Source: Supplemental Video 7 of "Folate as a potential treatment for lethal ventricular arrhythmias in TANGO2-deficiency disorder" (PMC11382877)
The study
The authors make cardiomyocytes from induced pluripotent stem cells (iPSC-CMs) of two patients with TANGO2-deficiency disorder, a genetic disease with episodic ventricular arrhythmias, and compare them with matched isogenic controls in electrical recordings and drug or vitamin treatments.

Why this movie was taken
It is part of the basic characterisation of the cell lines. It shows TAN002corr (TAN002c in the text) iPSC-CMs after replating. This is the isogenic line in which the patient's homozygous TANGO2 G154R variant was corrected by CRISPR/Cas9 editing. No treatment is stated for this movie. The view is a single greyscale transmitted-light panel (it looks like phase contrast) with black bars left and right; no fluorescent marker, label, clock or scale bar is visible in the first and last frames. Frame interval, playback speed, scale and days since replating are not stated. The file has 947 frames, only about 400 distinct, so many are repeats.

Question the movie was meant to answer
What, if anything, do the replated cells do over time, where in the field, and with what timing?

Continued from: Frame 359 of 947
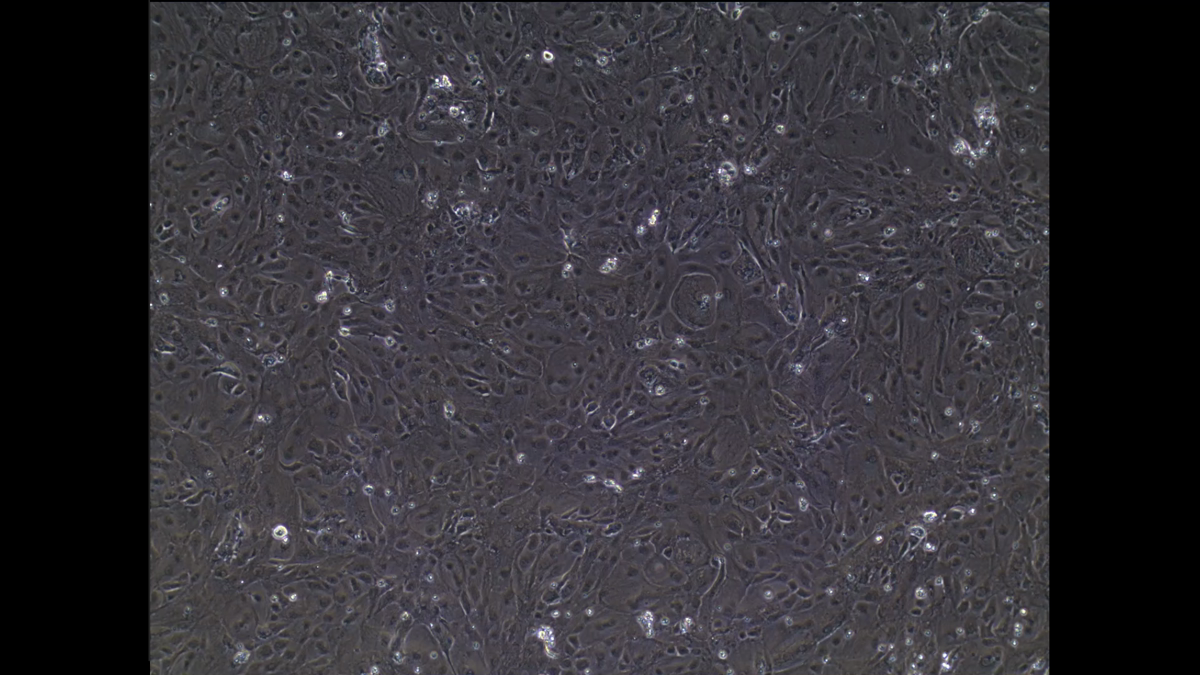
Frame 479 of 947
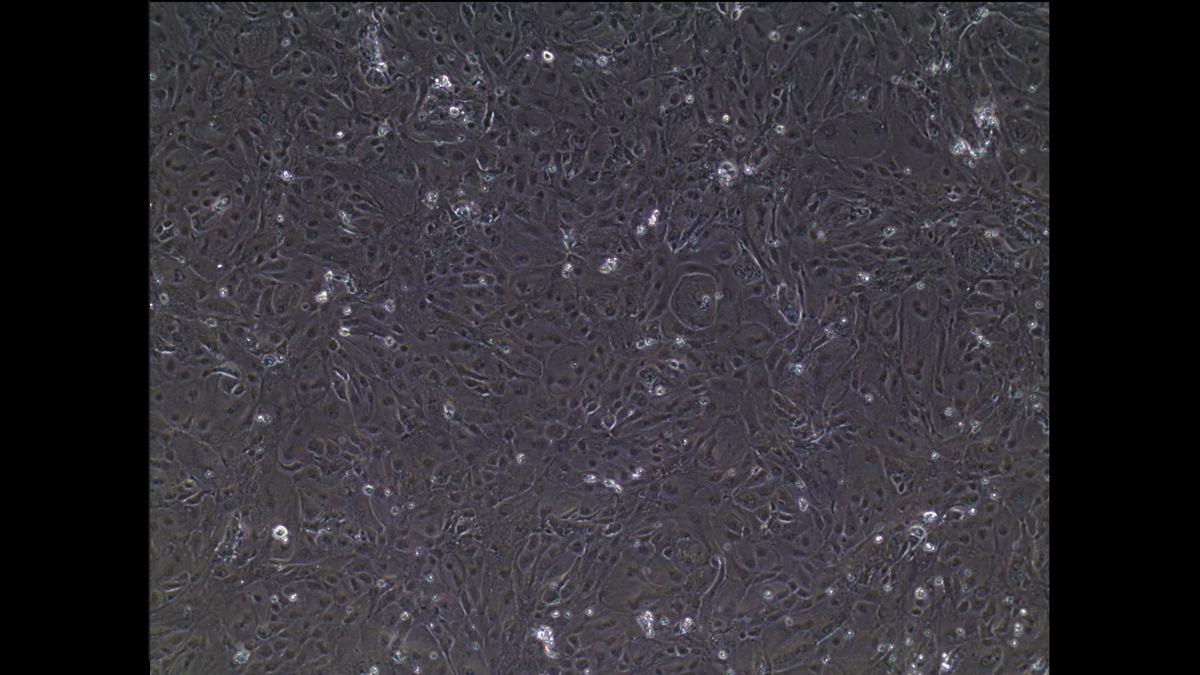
The corrected cardiomyocytes rest for most of this stretch, and a third beat begins in its last few frames. From about frame 361 to 473, the fan cells, the broad flat cell, the ringed cell and the rest of the sheet hold their positions, with no intermediate twitch. From 475 to 479, cells on one side of the field start to shift, reaching about a seventh of the peak averaged over the sheet.

The second interval is again about 192 frames, almost equal to the first. An even interval suggests that one pacemaking process drives the whole field, with a steady rate of spontaneous depolarisation.

The earlier-moving side is the same as before and the recording may favour it, so this is not evidence for where the action potential arises. The faint change at the hooked border of the broad flat cell is no larger than its flicker. The drifting rounded body has moved on by roughly another body width while the cells beneath it rested.

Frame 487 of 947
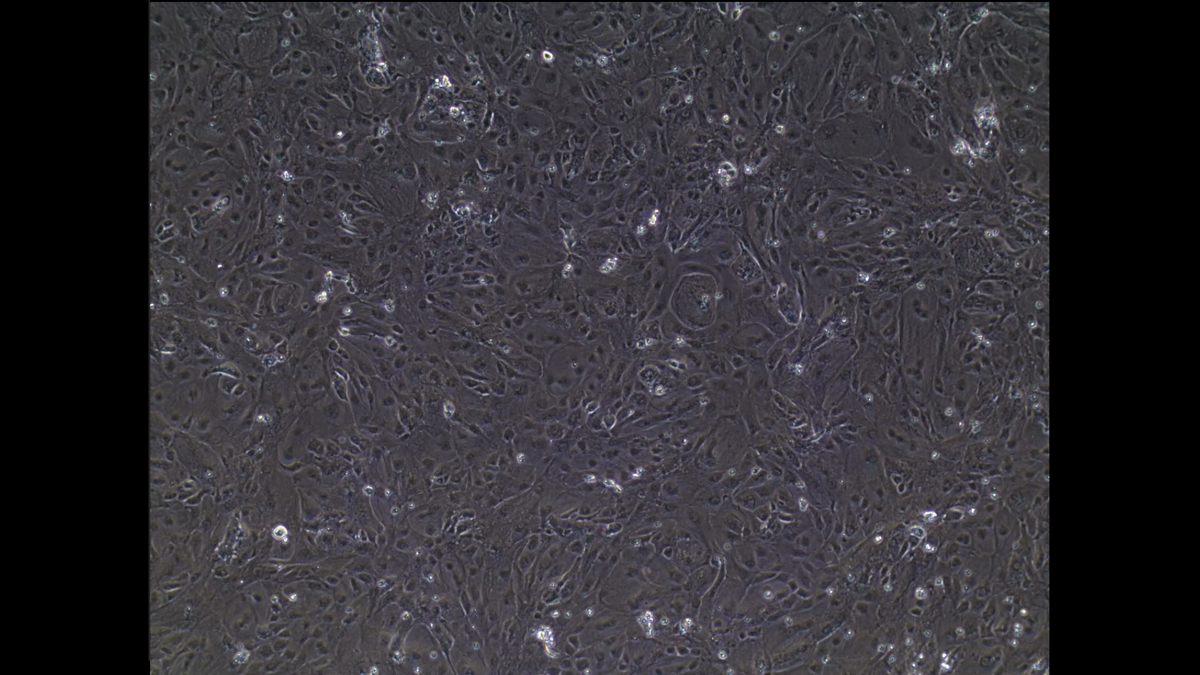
The corrected cardiomyocytes are in the rising phase of a third contraction. Displacement across the sheet climbs from about a seventh of its peak to four fifths within these eight frames, and the region that had not yet moved joins at frame 481. The cells beside the fan draw up and the elongated cells by the cluster of rounded bodies close in, as in the two earlier beats, while the ringed cell and hooked border barely move.

The speed of this phase reflects how abruptly calcium reaches the sarcomeres: each action potential triggers release in many cells nearly together, and crossbridges attach before pumps can lower calcium. With almost the whole sheet recruited within a few frames, electrical coupling between neighbours is probably good.

The sharpening of borders fits cells thickening as they pull. It is accompanied by real displacement, up to a few hundredths of a cell width in the strongest groups, so it is not only a change of image sharpness.

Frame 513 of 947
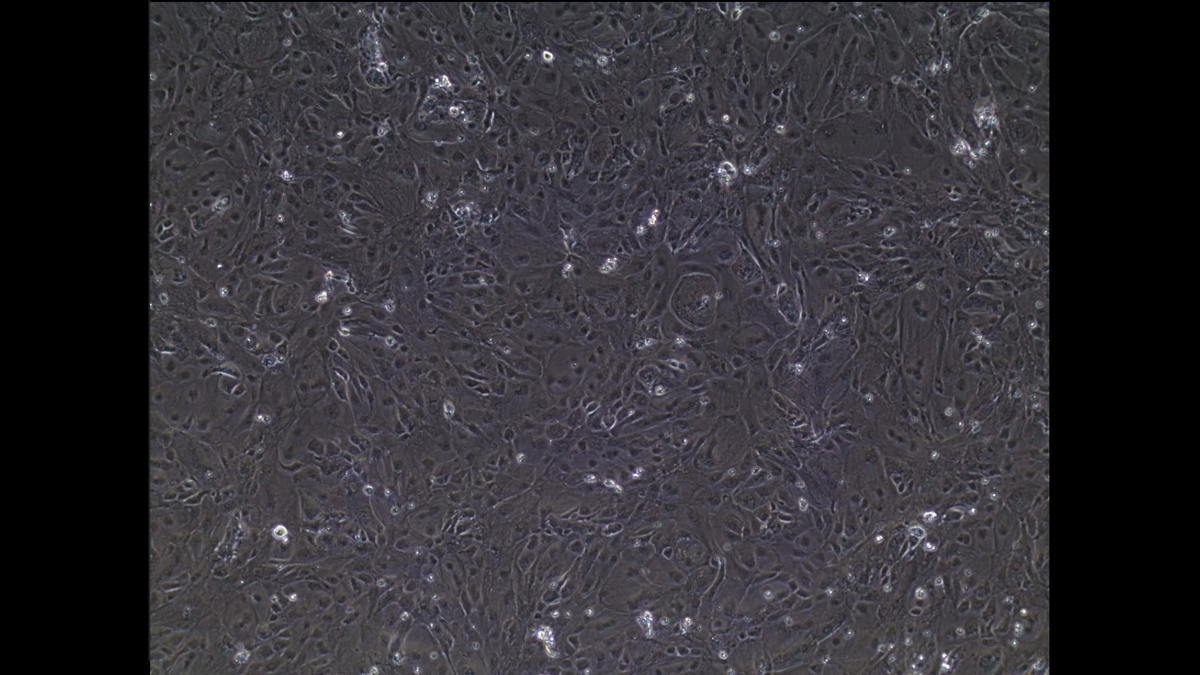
The corrected cardiomyocytes reach the peak of the third beat and then relax to about half. Displacement is greatest near frame 493, stays near that level to about 501, and has fallen to about half by 513. The time course resembles the first two beats, so the sheet is not weakening or prolonging its contraction from beat to beat.

At the peak, neighbouring groups pull in different directions around fixed points, so parts of the sheet shorten while others are stretched. This is how a layer anchored to a rigid dish contracts, since it cannot shrink as a whole.

Relaxation starts while many borders are still sharp, as calcium falls and stretched attachments begin to draw cells back. The elongated cells beside the cluster of rounded bodies recoil first, and the cells beside the fan follow more slowly. The hooked border stays almost still throughout.

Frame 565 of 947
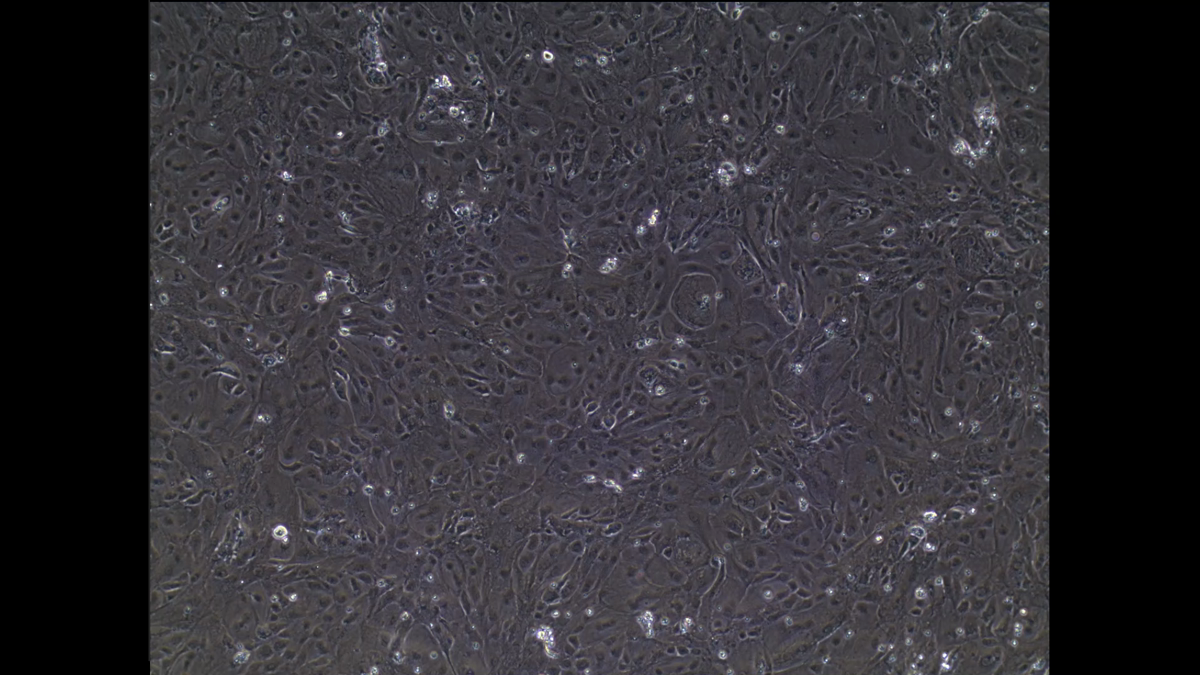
The corrected cardiomyocytes relax from the third beat and come back to rest. About half of the peak displacement remains at the start, about a third near frame 537, and less than a tenth at the end. As in earlier beats, the return is several times slower than the contraction, consistent with gradual removal of calcium.

The fading of the hooked rim around frame 539 falls on a sheet-wide compression refresh, and the hook itself hardly shifts, so it is not a separate local contraction. The rest of the softening accompanies cells moving back to their starting positions and probably reflects their flattening.

The sheet recovers the same shape after three beats. Its junctions and attachments to the dish therefore carry repeated tension without slipping, as a working control monolayer should.

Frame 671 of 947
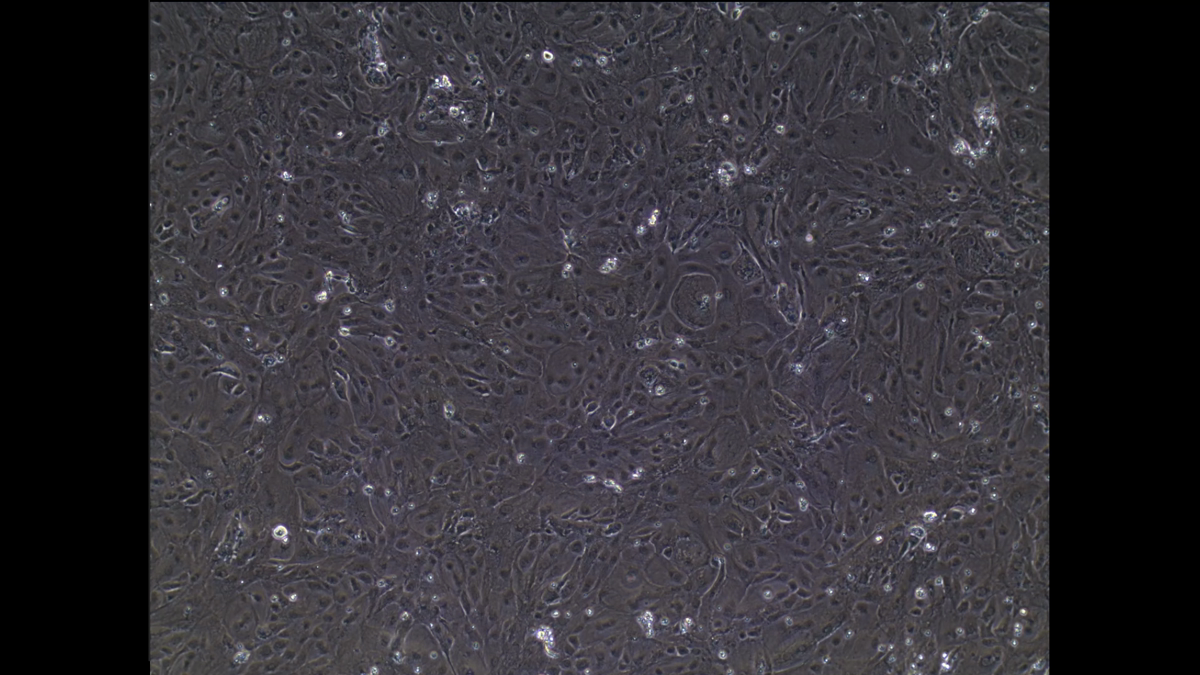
The corrected cardiomyocytes rest through almost all of this interval, and the first sign of a fourth beat appears in its final frame. From frame 565 to 669, the fan cells, the elongated groups and the ringed cell hold their positions with no intermediate twitch. At 671, cells on the side that has appeared to lead before shift slightly, about an eighth of a full beat averaged over the field.

The pause is of the same kind as the previous ones, so the pacemaking depolarisation is still reaching threshold on schedule. No isolated patch beats during it, which again suggests that the field is coupled to a single rhythm.

One rounded body turns from a dim outline to a bright spot and moves on by about half its width or a little more while the cells beneath it stay still. It is probably a loosely held dead cell or debris that has also shifted in depth, since a twitch beneath it would carry it back again.

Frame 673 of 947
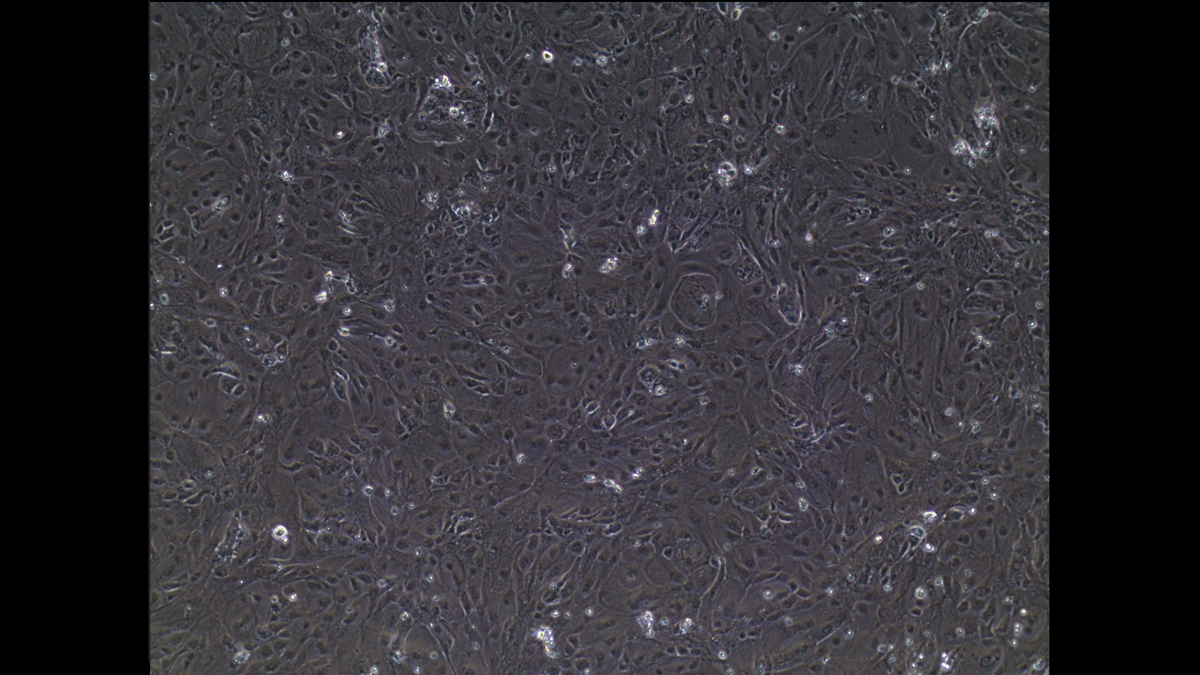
The corrected cardiomyocytes contract for the fourth time. Within this short step, displacement across the sheet rises from about an eighth to three quarters of its peak, and half of the field moves by more than the resting flicker allows. The same groups pull in the same directions as in earlier beats, while the large ringed cell again hardly moves.

The interval since the third beat began is about 196 frames, against 192 for each of the two before, so the rhythm is regular to within a few frames. That steadiness fits spontaneous, coupled firing from one source.

Sharpening of borders and nuclei accompanies the movement, probably because cells thicken as sarcomeres pull against the dish. Compression refreshes also occur in this recording, but they fall at other moments and do not displace cells, so they do not explain these beats. The earlier side is once more the one favoured by the recording, and the origin remains unknown.

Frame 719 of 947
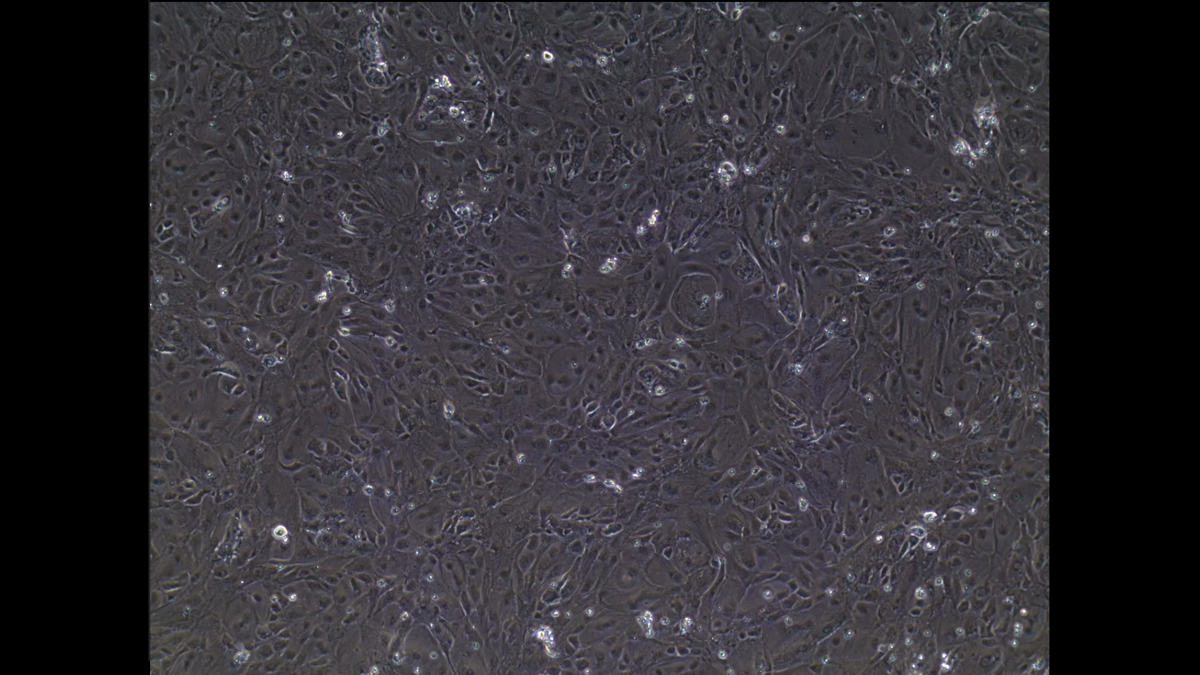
The corrected cardiomyocytes reach the peak of the fourth beat near frames 681 to 691 and then relax, with less than a third of the displacement left at the end. Half has gone by about frame 708. The amplitude and timing match the earlier beats, so calcium handling appears steady across the sequence.

The elongated cells converging beside the large ringed cell shift slightly and return, whereas the ringed cell itself scarcely changes. A spread, non-contracting stromal cell would behave this way, but so would a cardiomyocyte held by balanced pulls from all sides.

The rounded body above these cells drifts by about half its width over the interval without returning, while cells beneath go out and back with the beat. Its one-way course separates it from the contraction and again suggests a dead cell or debris loosely held on the sheet. The sudden softening on the last frame is mostly a compression refresh laid over the continuing relaxation.

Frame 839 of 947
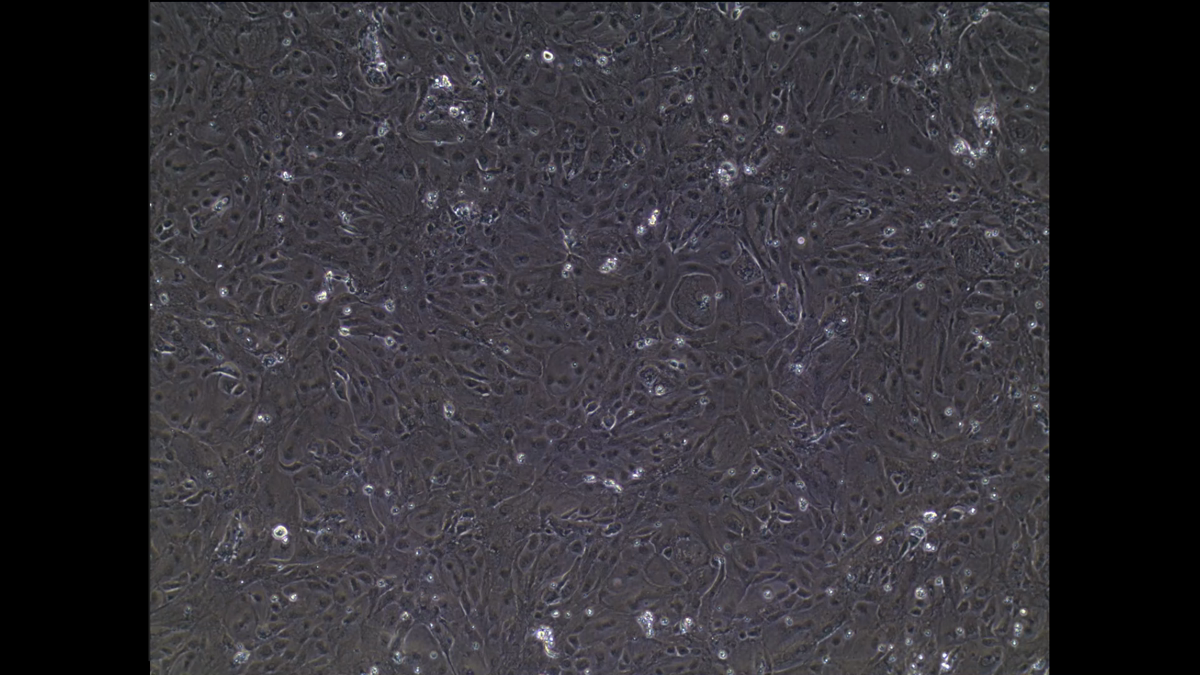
The corrected cardiomyocytes finish relaxing from the fourth beat and then rest. The remaining displacement falls below a tenth by about frame 757, and from there to the end the fan cells, the broad flat cell, the paired bright-edged cells and the rest of the sheet hold their positions. No extra or early beat interrupts the pause.

The softening of borders in the first part belongs to this relaxation, as calcium is cleared and cells flatten back to resting length. The lack of after-contractions matters for this control line: in other work, calcium leaking from the sarcoplasmic reticulum can trigger extra depolarisations, and no mechanical sign of that is visible here. Small electrical events that do not cause a contraction would not be seen.

The rounded body beside the ringed cell has moved further, by roughly half its width, while the cells beneath stay put, at a steady pace through both beat and pause.

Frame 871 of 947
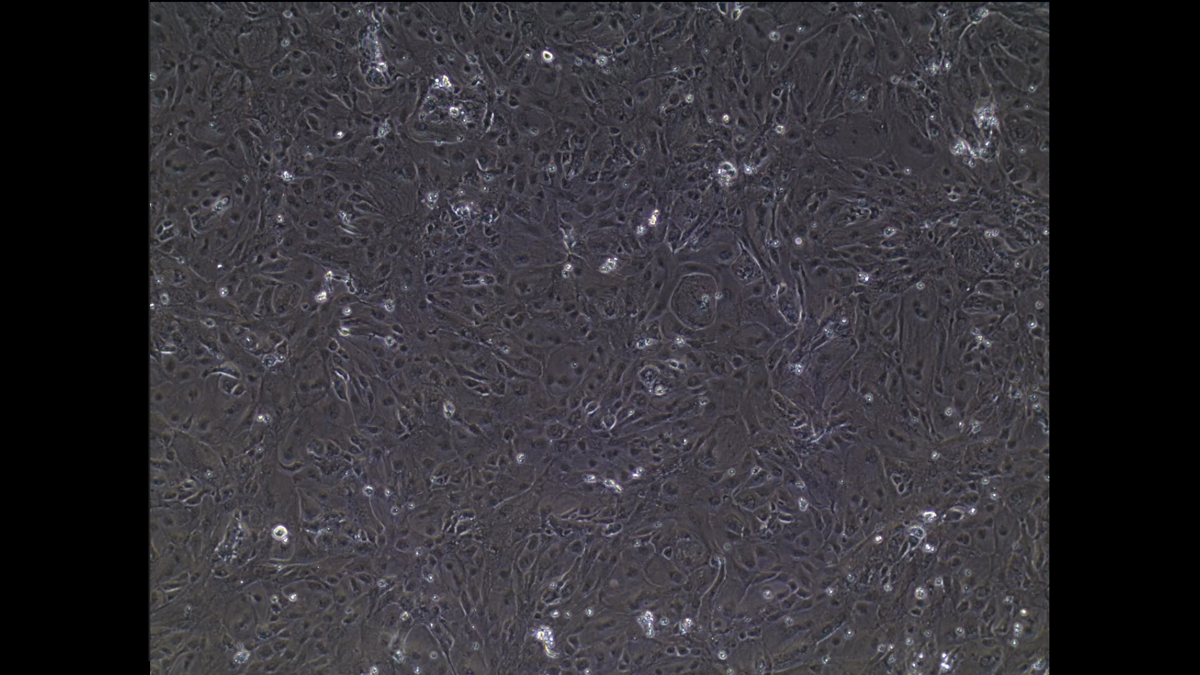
The corrected cardiomyocytes rest until about frame 863 and then begin a fifth beat. Displacement starts at 865 and reaches about four fifths of its peak by 871, with every region joining. The interval since the fourth beat began is about 194 frames, so five beats in a row keep nearly the same spacing.

The cells beside the fan draw up and the elongated cells by the cluster of rounded bodies close in, as on every previous beat. Each region probably has a fixed pattern of sarcomere direction and anchorage, which the same synchronous calcium rise reveals each time.

The hooked border of the broad flat cell does not move measurably around frames 850 to 863, when its rim flickers in contrast, and it hardly moves in the beat either. It is one of the quieter parts of the field and shows no local beat of its own.

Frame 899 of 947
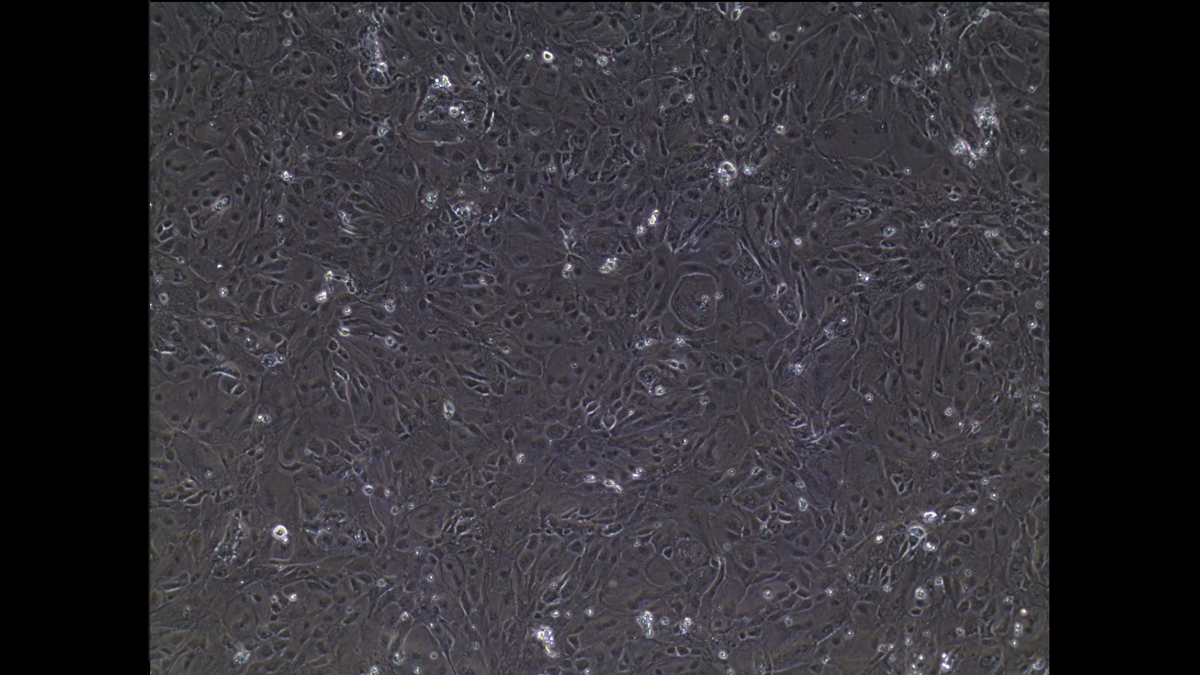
The corrected cardiomyocytes reach the peak of the fifth beat near frame 881 and have relaxed by more than half at the end. The whole field takes part, with the same amplitude as before. The contraction is therefore not local to the hooked border, whose rim changes contrast by only a few hundredths and barely shifts.

The regions relax at different times. By frames 893 to 899, the elongated cells beside the cluster of rounded bodies have passed their resting position and are pulled slightly the other way, while cells beside the fan still keep much of their displacement. Patches that clear calcium early are probably stretched for a moment by neighbours still under tension. This seems to repeat on each beat, as a stable local difference would.

The sudden softening on the last frame falls on a compression refresh, so the apparent speed of relaxation there is exaggerated.

